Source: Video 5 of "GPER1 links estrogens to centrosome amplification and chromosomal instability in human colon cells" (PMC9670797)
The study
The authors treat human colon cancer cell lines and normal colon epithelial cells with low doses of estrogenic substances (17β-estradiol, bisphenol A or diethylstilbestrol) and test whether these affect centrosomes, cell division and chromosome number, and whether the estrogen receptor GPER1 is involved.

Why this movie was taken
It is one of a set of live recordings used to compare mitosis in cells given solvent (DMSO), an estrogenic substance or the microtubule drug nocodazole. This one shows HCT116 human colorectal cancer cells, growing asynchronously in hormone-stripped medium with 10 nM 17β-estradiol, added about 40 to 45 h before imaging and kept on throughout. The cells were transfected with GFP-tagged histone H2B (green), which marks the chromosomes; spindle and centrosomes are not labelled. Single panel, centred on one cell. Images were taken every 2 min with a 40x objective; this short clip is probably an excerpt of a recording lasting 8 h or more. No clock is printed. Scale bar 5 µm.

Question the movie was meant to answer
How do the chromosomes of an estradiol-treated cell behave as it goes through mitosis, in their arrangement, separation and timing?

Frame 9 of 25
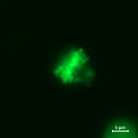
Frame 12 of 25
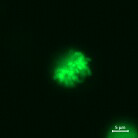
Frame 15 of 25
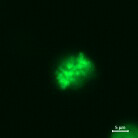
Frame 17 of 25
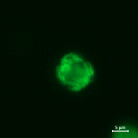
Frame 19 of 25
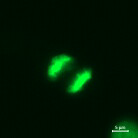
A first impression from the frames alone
The detached clump lies on the future division axis, beyond where that side's chromosomes later travel, which favours chromosomes behind a normal pole over a third pole. In frame 10 a line from the bar to the clump runs, by eye, within about 10° of the line joining the two anaphase sets in frame 19, and on the side of the daughter that later becomes kidney-shaped. The clump is about 6 µm from the bar, whereas each anaphase set is only about 4 µm from the midpoint in frame 19. Frame 8 shows a bar flanked by two dark spaces on opposite sides, roughly matching the two eventual poles once the bar has turned. Two ordinary poles ringed by chromosomes could therefore explain the dark gap, the arc and the clump. The notes left this open and did not use the later axis to test it. An extra pole lying close to that axis remains possible.

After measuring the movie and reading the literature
Stray chromosomes on division axis: ordinary latecomers
In one estradiol-treated colon cancer cell, a few late chromosomes lie beside the forming plate, roughly on the line along which the cell later divides; ordinary late-joining chromosomes near a normal spindle pole are the likeliest reason, but with no pole label the position cannot rule out an extra pole.

The cell is one human colon cancer cell given estradiol, with only its chromosomes labelled. As the plate forms, a small group of chromosomes stays apart on its lower right, beyond a dark gap. It is real: seen in frames 9 to 11, about 7% of the H2B signal, merged with the plate by frames 12-13.

The test that would decide the matter, counting labelled poles in 3D, cannot be run on this movie.

The reader's angle holds in this one cell. The line from plate to clump in frame 10 lies at 32-36 degrees, and the anaphase sets separate along 34-35.5. But the plate faced 46 degrees at that moment, had turned since frame 8, and later broadened as if tilting. Against its own plate the clump is 10-14 degrees off, and random placement at such distances gives 15 degrees or less in 32-65% of cases. In the other movies the match with the early-anaphase axis is consistent in one of three measured, V3; V2 is mixed, V6 misses, and V3's upper clump is 12-23 degrees off.

The distance argument depends on the reference. From the plate the clump is 5.4-6.0 um, against 4.0 um for each set; from the cell centre it is 4.6-5.2 um, inside that set's outer edge of 5.5 um. Paired dark spaces in frame 8 were not found, with a weak detector.

Does an on-axis clump favour two poles? Only slightly. By geometry, chromosomes caught between two neighbouring poles that later merge also lie on the final axis. V3, captioned multipolar, later shows such a loop, although pole number at that stage is unknown there too.

The ordinary reading is still likelier, about 70%: late chromosomes near a normal pole. There is one clump, quick joining, two near-equal sets and no clear laggard. The authors mark this very clump as unaligned, without a multipolar star, and caption the movie with alignment defects only. One nocodazole cell in their stills looks similar, and nocodazole did not significantly raise multipolarity. A merging third pole keeps about 22%, projection alone about 8%. Whether the clump is behind, beside or at a pole is untested, as is any effect of estradiol.

Late alignment of chromosomes near or behind poles is a described, regular route; multipolar prometaphases that divide in a bipolar way are published for colorectal cells. What is left is one cell's angle, and it adds no new biology.

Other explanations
(a) Transient third pole that merges with a same-side pole, about 22%. FOR: E2 raises multipolar figures in this study; by geometry, chromosomes between two merging neighbours lie on the final axis, so the on-axis test does not exclude it; V3, called multipolar, later has an on-axis loop. Caution: in Figure 4A the stars are on earlier stills and the later off-plate chromosomes carry arrowheads, so pole number at the loop stage is unknown in V2/V3 too. AGAINST: authors did not star this cell; no Y or X arrangement of the whole mass as in V2/V3. Untested: centrosome label. (b) Projection: clump off-axis in z, or a ring seen obliquely, about 8% as the sole cause. FOR: plate widening in frames 12-15. AGAINST: resolved gap and separate clump in frame 10. Untested: z-stacks, recorded at 2 um spacing but not in the movie. (c) Noise, splice, bleaching: rejected; consecutive frames, signal within about 11% of its mean.

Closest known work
Nearest: PMC9101661 (opened in passages), review: passage close to or behind the pole is a regular alignment route; unaligned chromosomes near poles at the end of spindle elongation = pseudo-metaphase. Same phenomenon; labelled poles there, no estrogen. PMC13258745 (opened in passages): chromosome volume behind poles falls quickly after nuclear envelope breakdown in control human cells; labelled spindle, 3D. PMC2719800 (opened in passages): colorectal lines including HCT116, multipolar prometaphases then mostly bipolar division; supports the rival. PMC9300461 (search abstract only). Left as new: only the angle and distance of one clump in one cell, which does not decide pole number.

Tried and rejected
Thresholds never separated clump from bar; plate-normal windows used instead. These windows favour pixels near the normal, so small offsets are partly built in; hence the random-placement comparison. Gap detector coarse. DMSO 'clump' (V1 frame 10, a check: 157-159 deg vs plate normal 172-173) used a low threshold and includes plate shoulder and haze; not counted. One frame 8 threshold (80) gave a wrong plate axis. Kidney shape dropped as evidence. My first draft said the off-plate signal repeats in 3 of 5 movies near the plate normal; against the later axis it is consistent in only 1 of 3 measured, so narrowed. It also leaned on V3 as showing that the test cannot discriminate; that rests mainly on geometry, now stated.

